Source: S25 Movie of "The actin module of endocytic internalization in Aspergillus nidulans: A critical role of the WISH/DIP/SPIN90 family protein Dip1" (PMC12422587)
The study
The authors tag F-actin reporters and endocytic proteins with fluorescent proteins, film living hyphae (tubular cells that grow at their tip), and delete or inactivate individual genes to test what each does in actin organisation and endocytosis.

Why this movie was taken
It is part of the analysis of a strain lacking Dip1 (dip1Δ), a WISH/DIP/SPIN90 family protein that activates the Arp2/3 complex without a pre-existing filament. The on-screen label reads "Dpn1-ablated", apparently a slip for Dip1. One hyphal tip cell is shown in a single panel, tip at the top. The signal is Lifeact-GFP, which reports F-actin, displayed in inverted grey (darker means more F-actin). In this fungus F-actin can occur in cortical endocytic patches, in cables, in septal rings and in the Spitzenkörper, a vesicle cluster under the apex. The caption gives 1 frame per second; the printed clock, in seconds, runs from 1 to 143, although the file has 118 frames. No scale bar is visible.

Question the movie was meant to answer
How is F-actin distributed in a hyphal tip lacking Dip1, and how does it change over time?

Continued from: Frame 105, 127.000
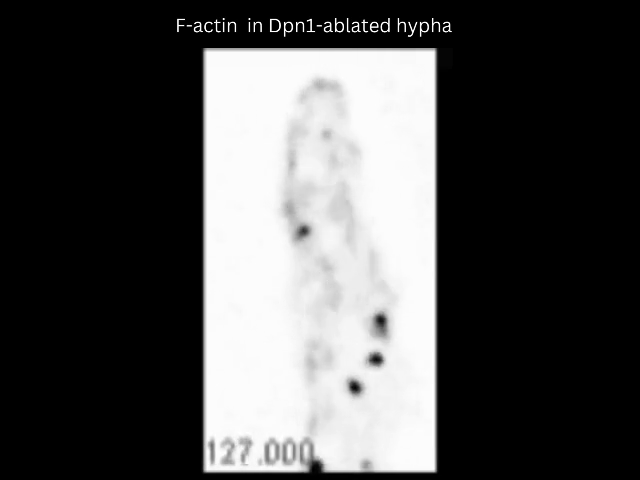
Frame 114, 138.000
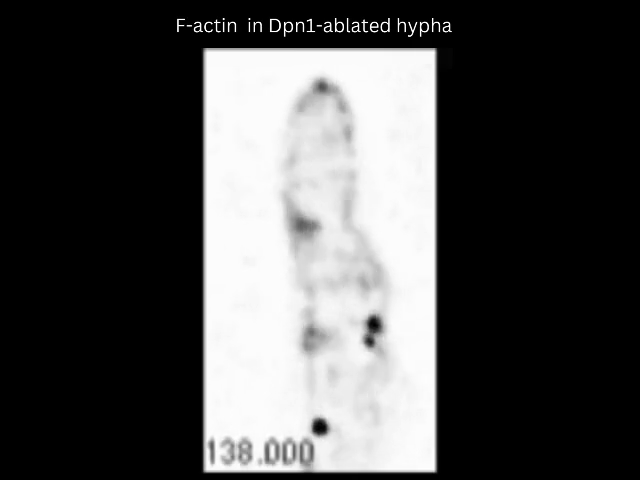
Patches behind the tip show clear assembly and dismantling while the cortical linings are weak, so patch building without Dip1 doesn't need dense bundles nearby. At the rear, on the long band's side, a small focus at 130 s grows in place into the largest patch by 138 s; a faint strand marked its site, so priming by residual filaments remains possible. Across the hypha, the inner patch dims in place from 131 s and is nearly gone by 137 s. Its neighbour shrinks while moving tipward after 132 s, as an internalised patch losing actin might. The front patch gains a partner by 130 s, and the two fuse into one focus by 137 s.

The dense focus on the band's side spreads by 130 s, recompacts briefly at 133 s and again at 137 s, and loosens inward within another second each time; my patch-like reading was premature, and shifting bundles or repeated assembly fit better. Thin strands cross the hypha beside it at 130–132 s. The apical focus regains F-actin by 137 s, with faint partial linings; the deeper haze from 136 s is largely display contrast.

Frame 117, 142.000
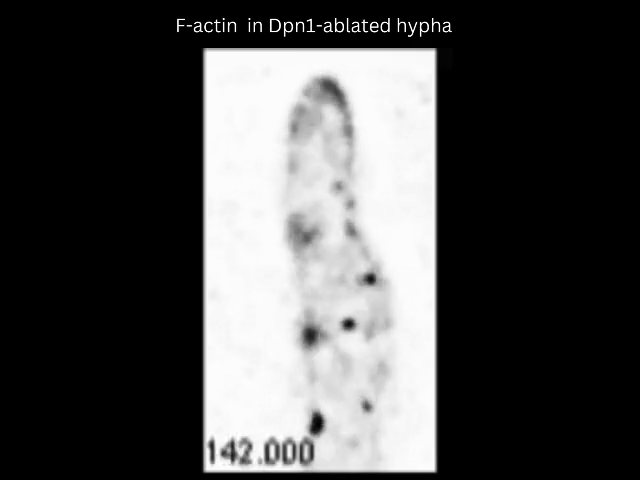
Patches behind the tip are replaced within about 4 s, and new ones arise by both routes. On the band's side, haze on the strand draws out into a spindle by 140 s and condenses into an intense focus by 142 s, as expected if existing filaments prime Arp2/3, although bundle condensation could look similar. Across the hypha, haze becomes a compact focus between 141 and 142 s, while a rear one grows from a faint point. The large rear patch persists, elongating slightly tipward.

The front focus has become two weaker foci by 140 s; the outer disperses and the inner compacts into an intense patch, as the partner behind shrinks away. My earlier "fusion" may therefore have been two patches overlapping.

Apical F-actin spreads into a broad cap joined to the opposite lining. Behind it, small foci appear along that flank, one drifting rearward, so the collar can briefly hold discrete actin spots without Dip1, but whether they are endocytic is unclear.

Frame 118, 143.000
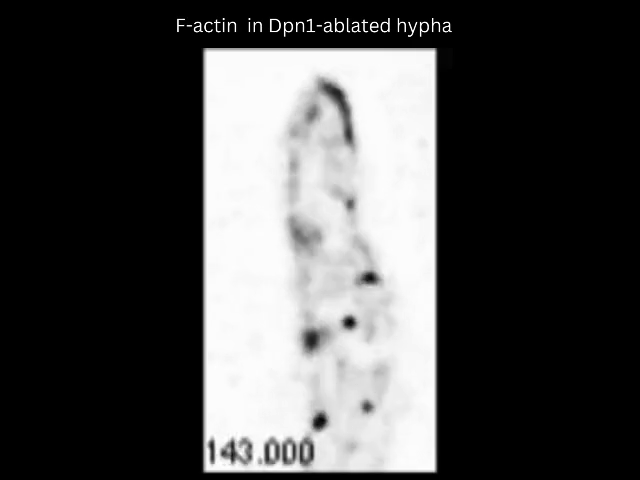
The F-actin near the tip reorganises within one second while the patches behind it hold, repeating the split between two actin systems. The broad apical cap and beaded opposite lining sharpen into one smooth, dense arc running from the apex down that flank, while the other shoulder keeps only a spot and weak haze. Loose filaments have probably been bundled against the cortex, as new polymerisation alone would not explain the simultaneous clearing of haze, though a focus shift could add to it.

Of the small foci behind this lining, the inner one becomes a faint strand leading to its neighbour, which persists, and the third is lost. Most were therefore probably fleeting condensations, which weakens my discrete-collar reading. The patches farther back stay intense, changing only slightly in shape.

So this hypha without Dip1 still builds and dismantles patches, but its subapical actin never settles into a stable collar of them.

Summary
This hypha lacks Dip1, which activates Arp2/3 without a pre-existing filament, yet it keeps F-actin polarised and quickly remodelled. Two populations behave differently. Near the tip, Lifeact-GFP marks an apical focus and cortical linings, probably bundled filaments. Display contrast varies about twofold between frames (the printed clock fades with it), so overall dimming and darkening are discounted here. What remains is clear. One flank's lining is dense to about 85 s, then thins to a quarter by 103 s. The opposite one rises and falls, making near-continuous horseshoes with the apex by about 43, 53, 65 and 85 s, dropping by 74 s, dominating at 105–112 s and largely gone by 126 s. Dense stretches of lining also travel rearward (28–54, 77–92 s) while the apex advances.

Farther back, compact foci that are probably endocytic patches assemble and disassemble throughout, many visible for about 5–12 s and some for 14–17 s (86–101, 23–40 s). Some grow from faint points; others condense from haze or along strands (60–62, 140–142 s). Existing filaments probably prime Arp2/3 there, but bundle condensation can look similar, and one reporter can't separate them.

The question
The movie answers partly. In this hypha F-actin sits in a variable apical pool, in long, often one-sided subapical linings, and in scattered, intense patches well behind the tip. Frames at 1, 48, 77, 110 and 143 s show this distribution; 71–74 s shows loss of one lining, 79–85 s its partial recovery, and 97–101 s patch disassembly. No stable subapical collar appears, whereas a Lifeact hypha of the same study with no mutation named keeps a nearly confluent collar at a steady distance behind its advancing apex.

Patch building without Dip1 is clear if these foci are patches. Against that hypha, foci behind the tip here are about as dense per hyphal area, last somewhat longer (median about 8 versus 5 s) and appear about a quarter less often. That is one hypha each, and bunched filaments may be counted, so slower or rarer initiation is suggested, not shown. Foci along flank cables occur in the non-mutant movies too. There is no endocytic marker, focus changes could mimic turnover, and about 25 of the 143 one-second time points are missing from the file, which blurs lifetimes.

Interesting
1. The apex advances by about half a hyphal width between 1 and 143 s while the flank contour stays roughly fixed, at about a third of its early speed after 110 s. Tip growth may tolerate an unstable collar, and may slow as the linings are lost. I'm fairly confident of extension and slowing, not of the link. Test: measure growth rate and cargo recycling in many wild-type and dip1Δ hyphae.

2. The opposite lining peaks at about 23, 43, 53, 64, 85 and 107 s, 10–22 s apart, suggesting irregular pulses of actin assembly or bundling on one flank. Calcium oscillations have been proposed to drive actin cycles in this fungus (PMC4860496), so a link is possible. Confidence is low: no regular rhythm. Test: film Lifeact with a calcium reporter in several focal planes at fixed display contrast.

3. Dense lining moves rearward at roughly a hyphal width per 20–40 s while patches hold their places. Cables here elongate from the tip and their filaments move rearward, faster (0.6 µm/s elongation, PMC4860496), so the linings may be slower bundles sliding or treadmilling. Confidence is moderate for the movement, low for mechanism. Test: photoconvert tropomyosin at the tip in dip1Δ.

4. Actin recondenses where a focus had dispersed (8–17 and 77–82 s). Persistent coats or leftover filaments may mark reusable sites. Confidence is moderate for recurrence, low for mechanism. Test: co-image SlaB and Arp2/3 with Lifeact, then inhibit Arp2/3 or deplete formin or fimbrin.

